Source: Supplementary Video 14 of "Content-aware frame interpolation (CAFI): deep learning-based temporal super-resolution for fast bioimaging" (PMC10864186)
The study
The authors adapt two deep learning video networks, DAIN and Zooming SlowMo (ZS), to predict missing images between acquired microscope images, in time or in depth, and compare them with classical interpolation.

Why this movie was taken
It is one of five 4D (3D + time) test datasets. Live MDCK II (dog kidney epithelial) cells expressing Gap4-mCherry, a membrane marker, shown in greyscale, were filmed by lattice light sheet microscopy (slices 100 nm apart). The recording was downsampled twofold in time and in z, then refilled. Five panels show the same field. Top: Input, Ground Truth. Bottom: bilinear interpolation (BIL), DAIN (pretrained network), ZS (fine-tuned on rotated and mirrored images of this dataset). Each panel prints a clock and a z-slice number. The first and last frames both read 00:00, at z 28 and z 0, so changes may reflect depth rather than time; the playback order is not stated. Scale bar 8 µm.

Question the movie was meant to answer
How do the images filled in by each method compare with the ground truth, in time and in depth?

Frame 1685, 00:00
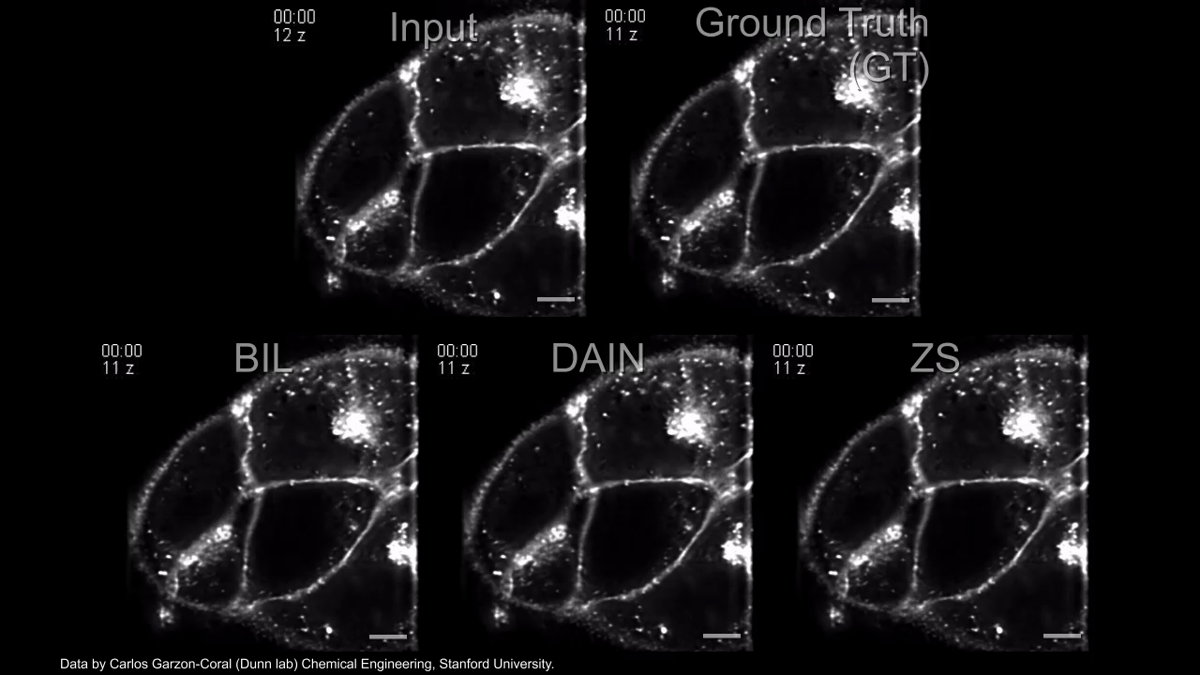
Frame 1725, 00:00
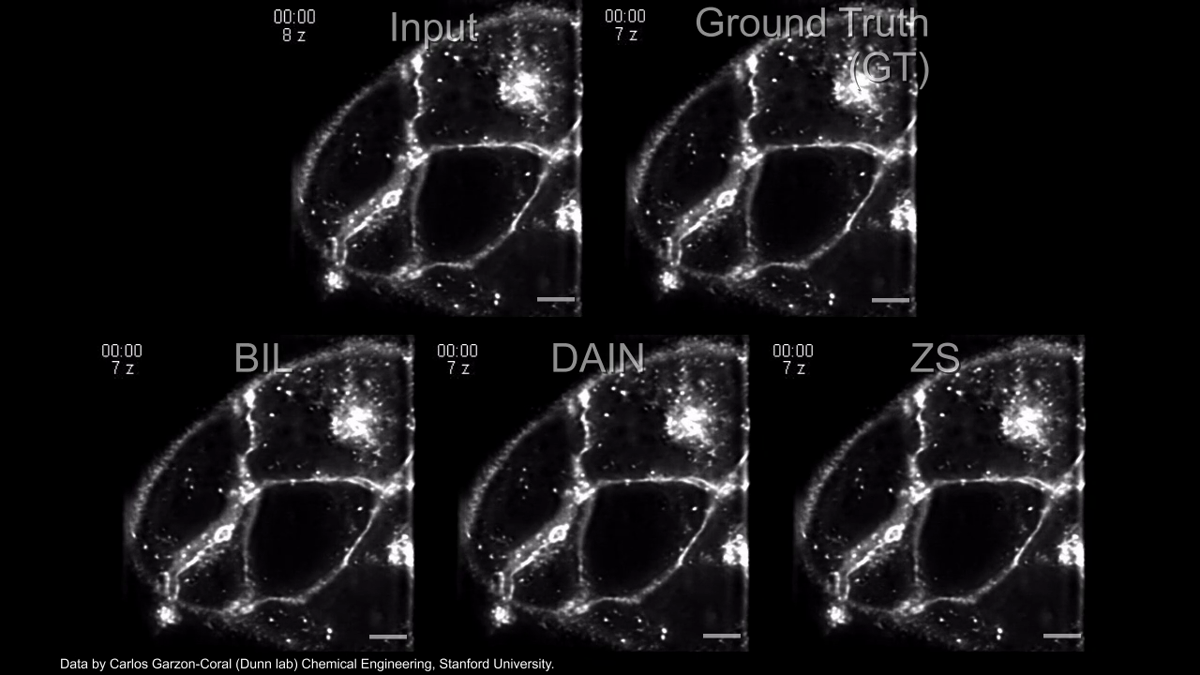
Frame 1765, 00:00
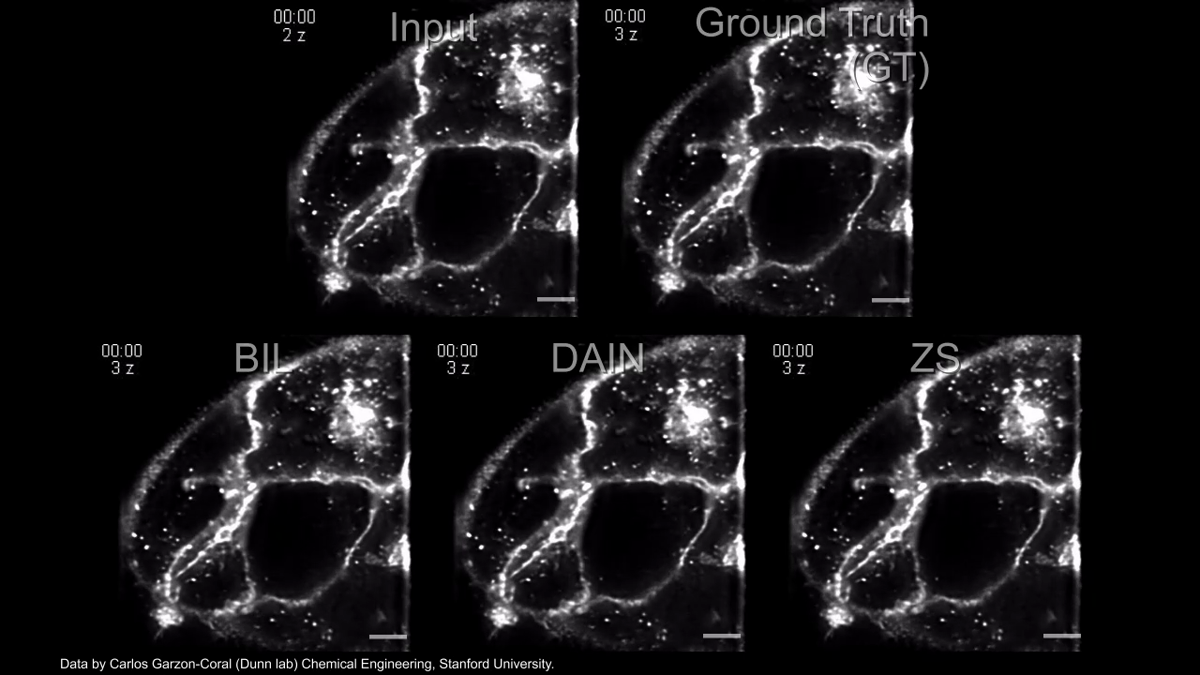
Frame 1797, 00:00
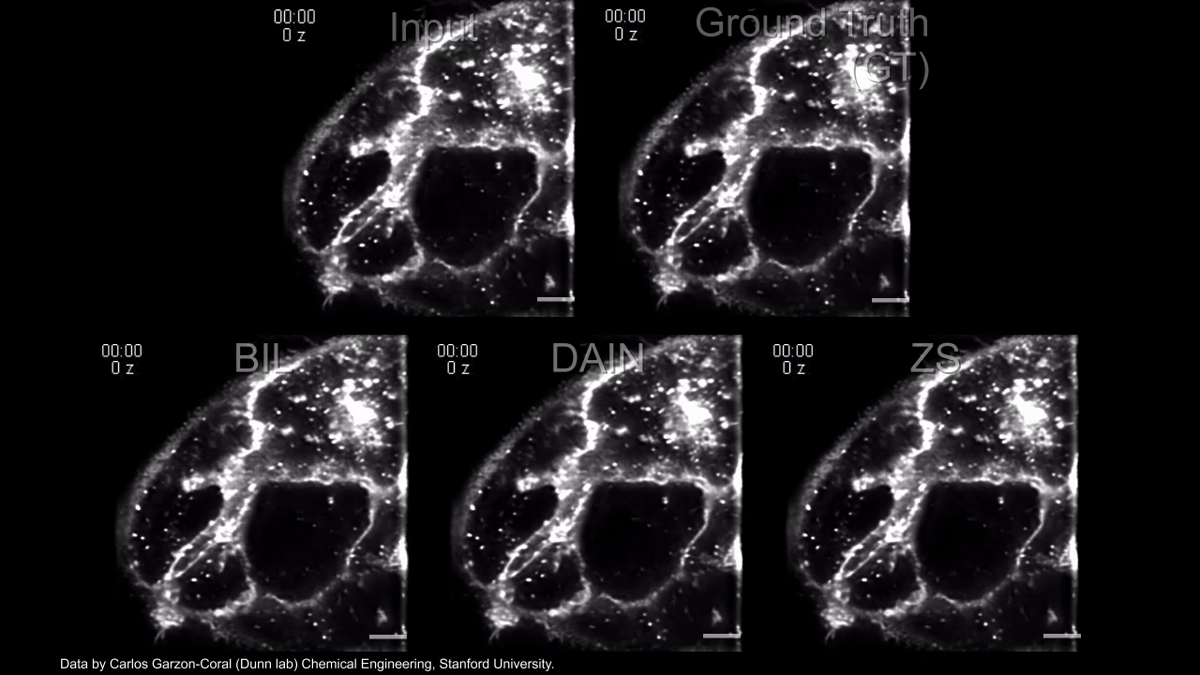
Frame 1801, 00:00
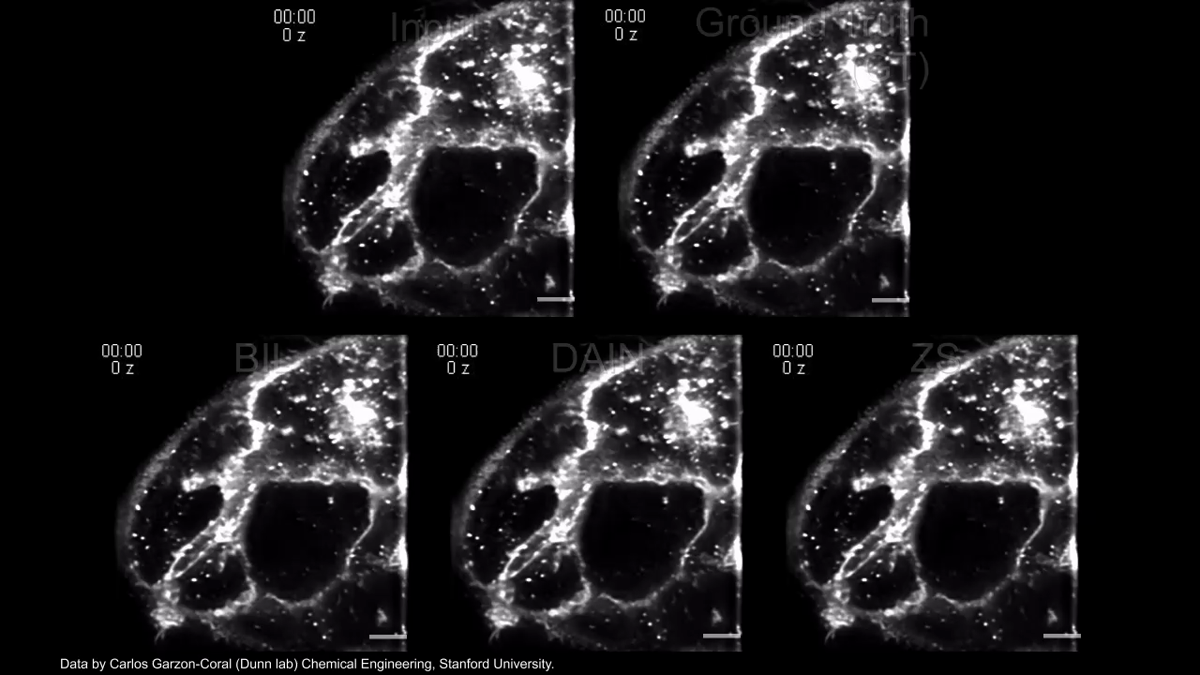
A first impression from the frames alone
The middle cell's interior is nearly empty of membrane almost edge to edge, unlike its neighbours. Seen: from about z 11 down, the middle cell is a dark area nearly as wide as the cell, roughly three scale bars across by eye, with almost no puncta, haze or hub. At z 0 the upper cell is packed with puncta and the left and lower-right cells hold some. The void is about as dark as the background outside the island. At z 28 the same cell still had vesicles on one side. Established: nuclei exclude membrane markers, and MDCK cells can form fluid-filled lumens, vacuolar compartments or domes lifted from the substrate. Inference: the void could be a nucleus filling the section, a cell rounding with dispersed endomembranes, a fluid space under or inside the cell, or simply weak internal labelling. It looks large for an ordinary nucleus, so the notes' default nuclear reading deserves a check.

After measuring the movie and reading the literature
Dark middle cell: probably nucleus, not proven
In one of four kidney cells filmed, the inside looks almost empty of membrane label near the base, emptier than its three neighbours; a nucleus surrounded by faint cytoplasm is the likeliest reason, but low label and black-level clipping do not fully account for it and no DNA stain was used.

No DNA stain or lumen tracer was used, so what fills this dark cell cannot be proved here; and one part of my first explanation, weak labelling, failed its test.

The observation holds. In 1 of 4 cells, the lower interior carries almost no membrane label. At z 3, 95% of its central pixels are at the black floor, against 2%, 0% and 17% in the upper, lower-right and left cells, and it is the emptiest at all 12 depths sampled. The dark area is about 26 x 24 um at z 0-3, with few puncta, and it appears in Input and ground truth, so the networks did not invent it. My earlier remark that the left cell also reads zero was a box-placement error and is withdrawn.

The dark area has structure. A near-zero core 12-18 um wide stays in one place from z 0 to z 20; to its right a faint haze rises to the contact, and vesicles lie on that side at z 16-26. Since membrane labels leave the nuclear interior unlabelled, a nucleus beside faint cytoplasm is the likeliest reading, about 75%. The neighbours have dark domains of similar extent at z 18 after scaling.

Display clipping helps: as the island dims over time, the interiors of 2 of 3 neighbours fall to the floor too. But dimness does not explain everything. The middle apical cap is only slightly below the lower-right cell's (46.6 v 55.8), and scaling the neighbours' haze predicts 4-9 at z 3-18 where 0-1 is seen. Near the base the scaled dark area also exceeds that of two neighbours (378 v 170 and 167 um2). That shortfall has no tested cause.

A vacuole should be edged by labelled membrane; 5-6 of 8 directions show no extra peak and the others peak well outside the dark edge, although the left side is unresolvable. A blister under the cell is disfavoured because all four cells share the dome shape and a similar axial fall below the cap, but a thin roof would not be resolved. The flat shape and 7.5 min persistence argue against mitosis.

Supplementary Figs S17-S19 picture this cell without comment; at z:8 it is still dark, with sparse puncta. The nearest paper opened, PMC11842846, shows MDCK nuclear size varying with cell size. What is left is one unusually empty cell, probably ordinary.

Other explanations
1) Fluid-filled intracellular vacuole or VAC-like compartment, about 0.06. For: emptier than all 3 neighbours' dark domains, and haze below prediction. Against: sector profiles show no local peak before the contact in 6, 6, 5 and 6 of 8 sectors at z 3, 11, 16, 20; the peaks that occur (0, 135, 315 degrees) lie 12 px or more outside the dark edge, more like vesicles or contacts than a rim. On the left the edge is only 3-9 px from the contact, so a rim there is unresolvable.
2) Fluid blister under the cell, about 0.04. For: dome shape in xz, floor-level signal; the S17 z:8 plane is still dark there. Against: neighbours have the same dome shape; signal falls below the cap at a similar rate in all four cells (0.23, 0.36, 0.22, 0.31 of peak 8 slices down). This does not exclude a thin roof, which the axial blur would merge.
3) Unusually large or polyploid nucleus, about 0.08. Against: core 12-18 um. Clipping hides any nuclear edge, so not excluded.
4) Rounding/mitosis with dispersed membranes, about 0.02. Against: flat cell, void persists 7.5 min.
5) Low label plus clipping alone, no nucleus, about 0.04: the scaling prediction speaks against it.
6) Interpolation artefact, under 0.01: present in Input and GT.

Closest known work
Nearest, opened at passages: PMC11842846, MDCK nucleus and cell areas vary widely and correlate. Same: nuclear size in MDCK varies with cell size. Differs: no membrane marker; I read no absolute areas, so it does not validate 12-18 um. Left as new: only that one cell's interior is emptier than three neighbours', without known cause.
PMC5428707 (opened): lipid-anchored Lyn in MDCK on plasma membrane and perinuclear endomembranes. Differs: no 3D void.
PMC11542918 (opened): giant unilocular vacuoles in matrix-detached MCF-10A cells after actin disruption; adherent cells did not form them there. Differs: this cell is in an adherent island, no resolved rim.
PMC13547361 (opened): vacuolar apical compartments in MDCK on calcium depletion. Differs: no depletion, no rim.
PMC10690596, PMC6398478: domes/detachment, search abstracts only, not opened.

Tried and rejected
Box minima for the left cell were contaminated by outside background and are withdrawn. The first cap means (42.6 v 86.5, 59.7, 86.3) came from 5-6 points per cell; the grid medians replace them, and 'half the label' is dropped: it holds against upper only. For upper and left, many cap peaks lie at the stack top (1110 of 2890 and 1848 of 3372 inside), so their caps are uncertain. The relative-threshold areas used the old caps. Void-versus-outside comparison is uninformative (both 0). Watershed leaked into the lower-left wedge at z 0-3; counts there were limited to x>750. The first rim test covered one sector; a check covers eight. Searches found no earlier GAP43-mCherry MDCK lattice light sheet report.

